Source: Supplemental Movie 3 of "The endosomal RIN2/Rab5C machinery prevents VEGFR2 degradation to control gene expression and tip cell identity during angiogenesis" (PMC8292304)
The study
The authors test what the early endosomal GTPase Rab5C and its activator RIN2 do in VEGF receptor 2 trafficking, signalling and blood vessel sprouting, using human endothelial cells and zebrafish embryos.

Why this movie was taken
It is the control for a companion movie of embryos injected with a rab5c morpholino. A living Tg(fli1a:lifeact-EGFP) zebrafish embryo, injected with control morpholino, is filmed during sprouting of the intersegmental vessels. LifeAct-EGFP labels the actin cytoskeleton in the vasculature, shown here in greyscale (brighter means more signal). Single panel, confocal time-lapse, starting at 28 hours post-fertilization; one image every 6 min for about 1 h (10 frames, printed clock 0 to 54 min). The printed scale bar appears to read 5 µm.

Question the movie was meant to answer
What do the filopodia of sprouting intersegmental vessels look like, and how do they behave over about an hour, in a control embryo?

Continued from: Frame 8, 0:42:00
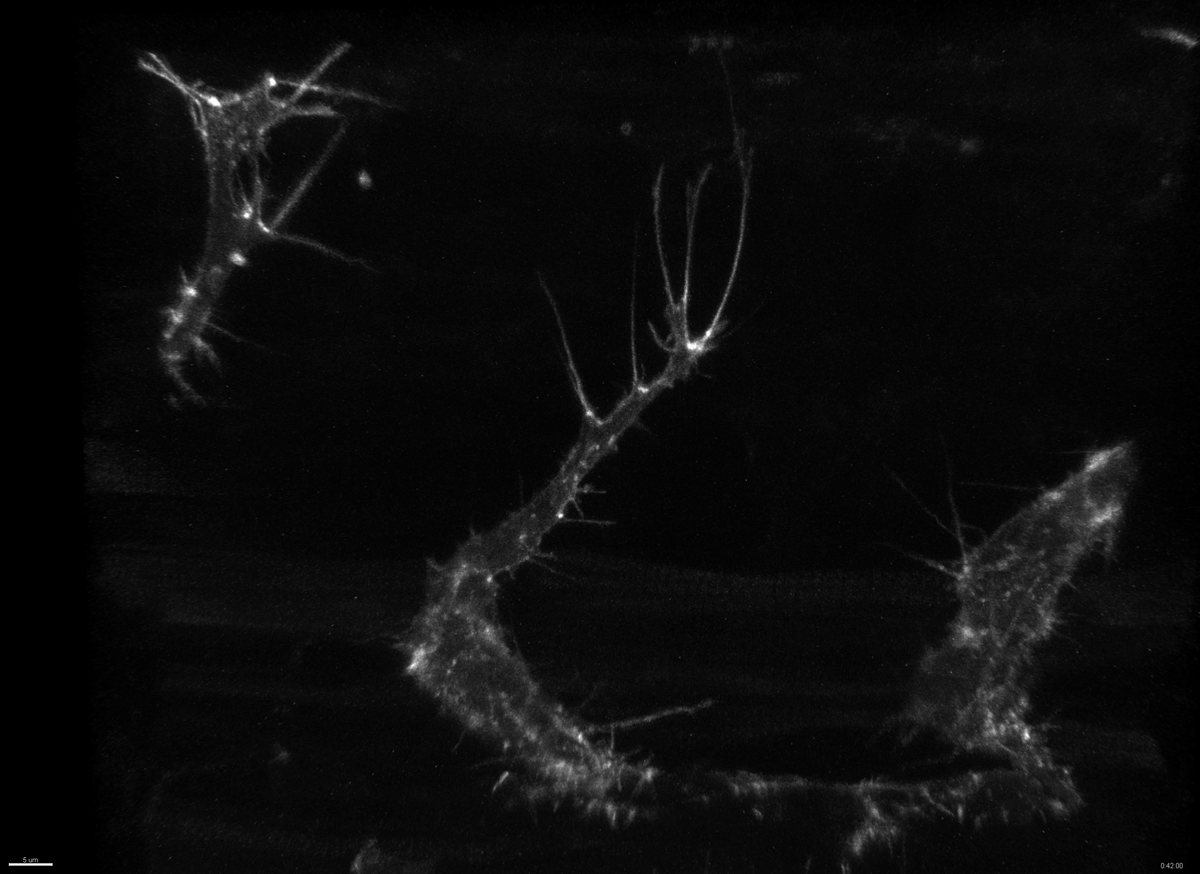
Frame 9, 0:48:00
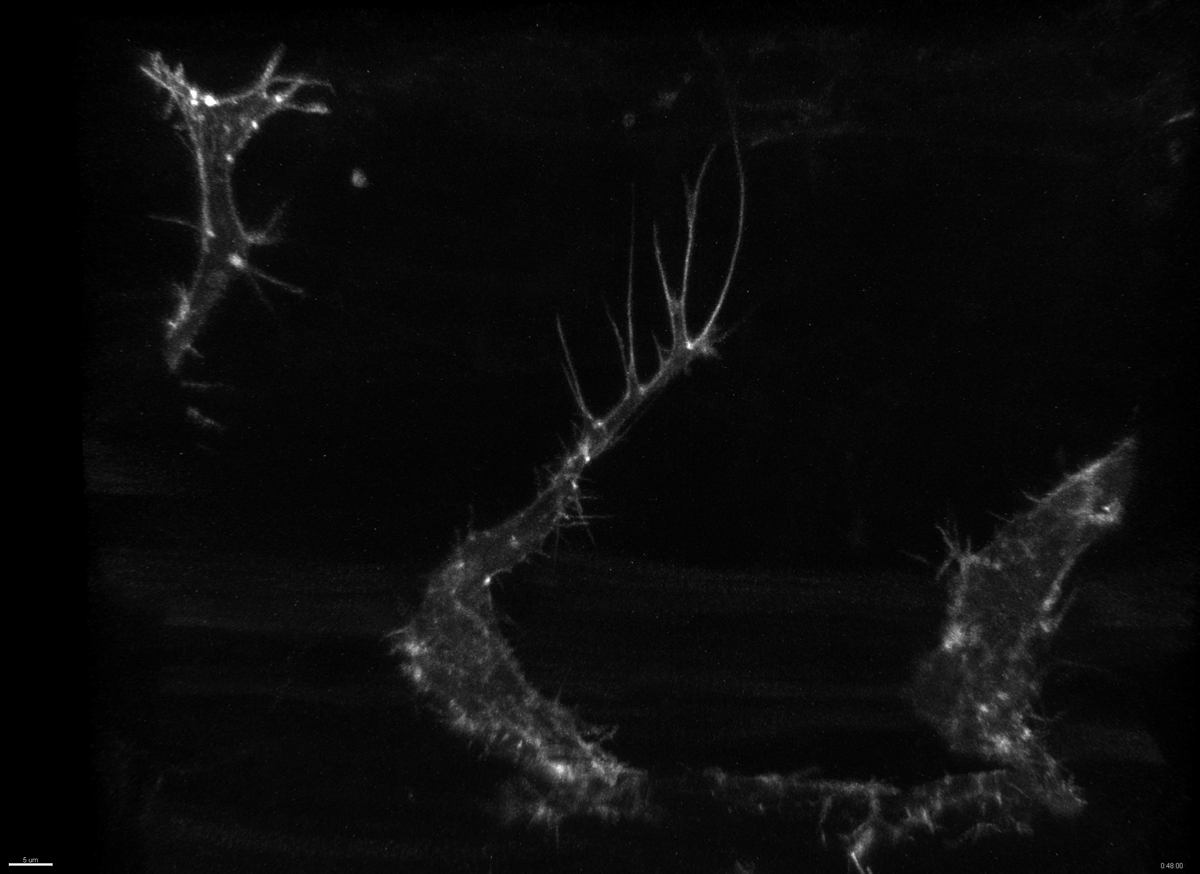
The endothelial cells now pull in many of their longest probes, so the long filopodia at 42 min were not a settled state. In the upper-left cell, the 12 to 15 µm mid-shaft filopodia are replaced by a bent, roughly 5 µm stub and a probe of about 8 µm. The strands beside them disappear and the flank becomes a smooth concave edge, probably as cortical tension draws the cell margin inward. Actin brightens along the opposite flank, and the upper arms carry shorter, thicker protrusions. The lower tail now appears as separate fragments, either a retracting process or one partly out of focus.

The third segment loses its 13 µm probes, a retraction of over 1 µm/min, yet short ones still mark its node. Sites therefore outlast individual filopodia.

The central sprout stays exploratory. Its new shaft filopodium lengthens to about 23 µm, slower than its initial burst, and the long front filopodium persists, while two neighbours shorten by about 4 to 6 µm.

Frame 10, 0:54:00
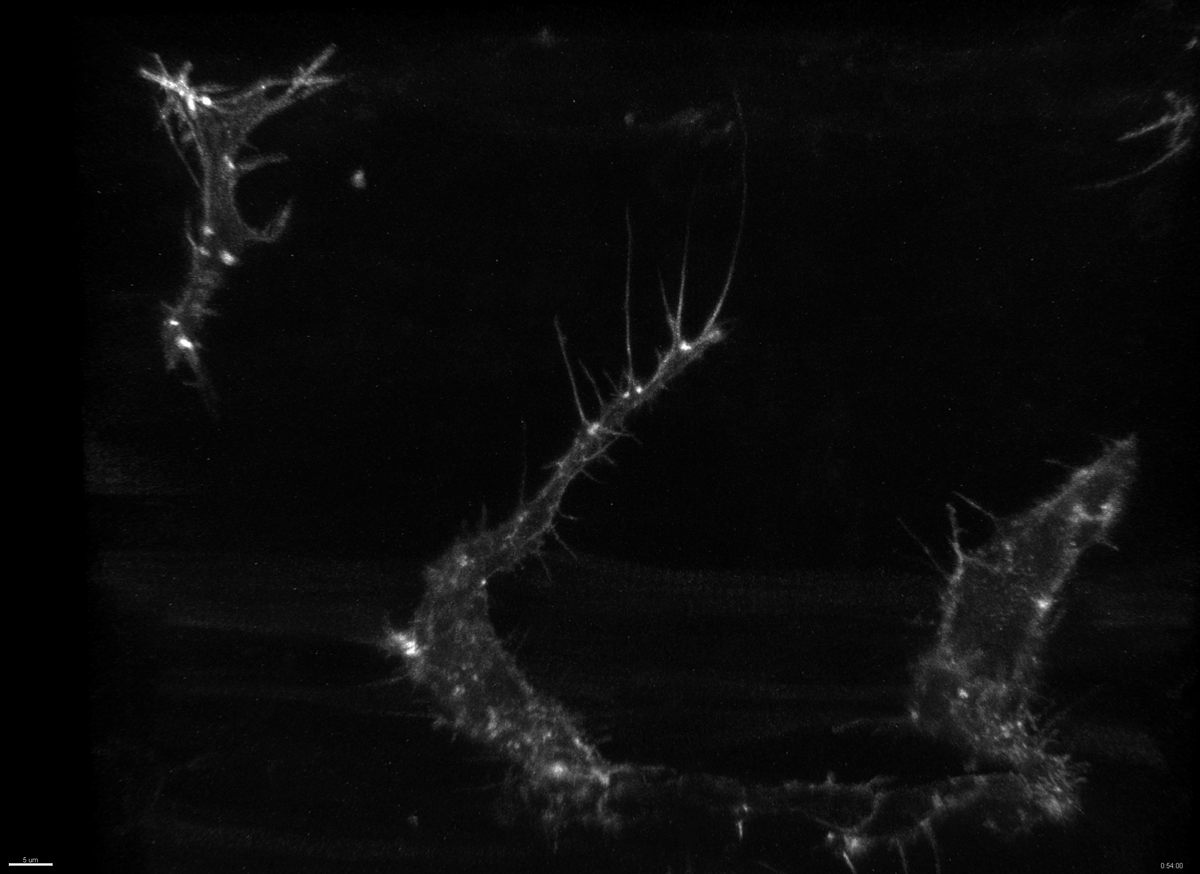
The leading end of the central sprout now gathers dense actin about 3 µm past its front node, at the base of the longest filopodium, while the cell body's edge gains less than 1 µm. Actin is probably being built up at a persistent probe before any real advance. That filopodium still spans nearly 30 µm but ends short of the field edge it reached before. Its once-beaded neighbour thins and shortens and the shaft filopodium loses about 2 µm. Actin concentrates strongly on the convex flank, perhaps at a new probing site.

The upper-left cell loses its 8 µm probe and extends one of about 6 µm higher up, while the bent stub broadens into a hook. Its tail is continuous again, with dense actin spots, so retraction at 48 min now looks unlikely. The third segment's node regrows probes of roughly 5 to 8 µm, supporting sites that outlast individual filopodia. The faint basal strand joins both sprout bases, favouring aortic endothelium. Another cell's protrusions, only hinted at 48 min, reach in at the dorsal level beyond the third segment.

Over the hour, filopodia turn over within minutes while the sprouts change slowly: allowing for whole-embryo drift, the central front gains 2 to 3 µm and the third segment's tip about 5 µm, and the upper-left cell spreads its top into a T.

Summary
Endothelial cells of the intersegmental sprouts explore the trunk with actin-bundled filopodia. In other work, Vegfa acting through VEGF receptor 2 promotes these, and endosomal trafficking tunes the signal; neither was imaged here. At 0 min, LifeAct shows the central sprout with a fan of long filopodia at its front and shorter ones along its shaft. By 12 min, actin-rich cell body has filled in behind a knobbed process, but by 18 min it has receded. Individual filopodia then keep growing and shrinking while their summed length at the front fluctuates without a trend. Probing of the concave flank peaks at 30 min and falls by 36 min, when two front filopodia form an apparent loop that opens by 42 min. Allowing for whole-embryo drift, the central front gains only 2 to 3 µm in the hour and the third segment's tapering tip about 5 µm. The upper-left cell changes most: forked at 0 min, it moves its actin to the upper arm by 12 min and spreads its top into a T about 27 µm wide by 36 min. This is probably the start of the dorsal longitudinal vessel, which in other work forms as tip cells join from about 30 to 32 hpf [PMC8977097]; no joining is seen here. A strand between the sprout bases appears by 18 min, probably the aortic roof entering the imaged depth.

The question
The movie answers the question clearly for this embryo, but only partly for controls in general. Filopodia are thin, mostly unbranched and often based on actin-bright spots. They are longest at the central sprout's front, reaching at least 30 to 35 µm by the 5 µm scale bar (some meet the field edge at 36 and 42 min), and usually shorter along the shaft (0, 12, 30, 42 and 54 min). Most change or vanish within one or two frames, with net rates commonly 1 to 3 µm/min, while a few persist longer (42 to 54 min). Six-minute sampling misses brief filopodia and blurs identities, and projection and limited depth hide contacts and parts of cells. One embryo, with control status inferred, cannot show what Rab5C does.

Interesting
1. Filopodial sites outlast filopodia. The third segment sends a long probe from another site at 18 min, but one flank node, bright by 24 min, repeatedly regrows probes to 54 min. A spot on the central shaft holds its place from 6 to 54 min beside a site that keeps its probes. These may be lasting sites of actin nucleation, adhesion or receptor signalling. I am moderately confident in the persistence but not in the cause. Imaging every 10 to 20 s with tagged VEGF receptor 2, Rab5C or an adhesion marker would test it.

2. The central sprout's long filopodia point mostly to one side, probably dorsally, although its shaft runs obliquely (0, 30, 42, 54 min). This could reflect a guidance cue or restricting tissue. The bias is clear here; its cause is a guess. Measuring angles across embryos, with somites labelled and Vegfa or semaphorin–plexin signalling altered, would help.

3. The upper-left cell loses one arm as the other gains actin and broadens (0 to 30 min). An actin spot stays where the lost arm stood (18 to 54 min), and new probes grow beside it from 30 min. Its arms may compete for actin or cytoplasm. I have low to moderate confidence, since one cell did this and its top meets the field edge. Photoablating an arm or locally activating Rac would test it.

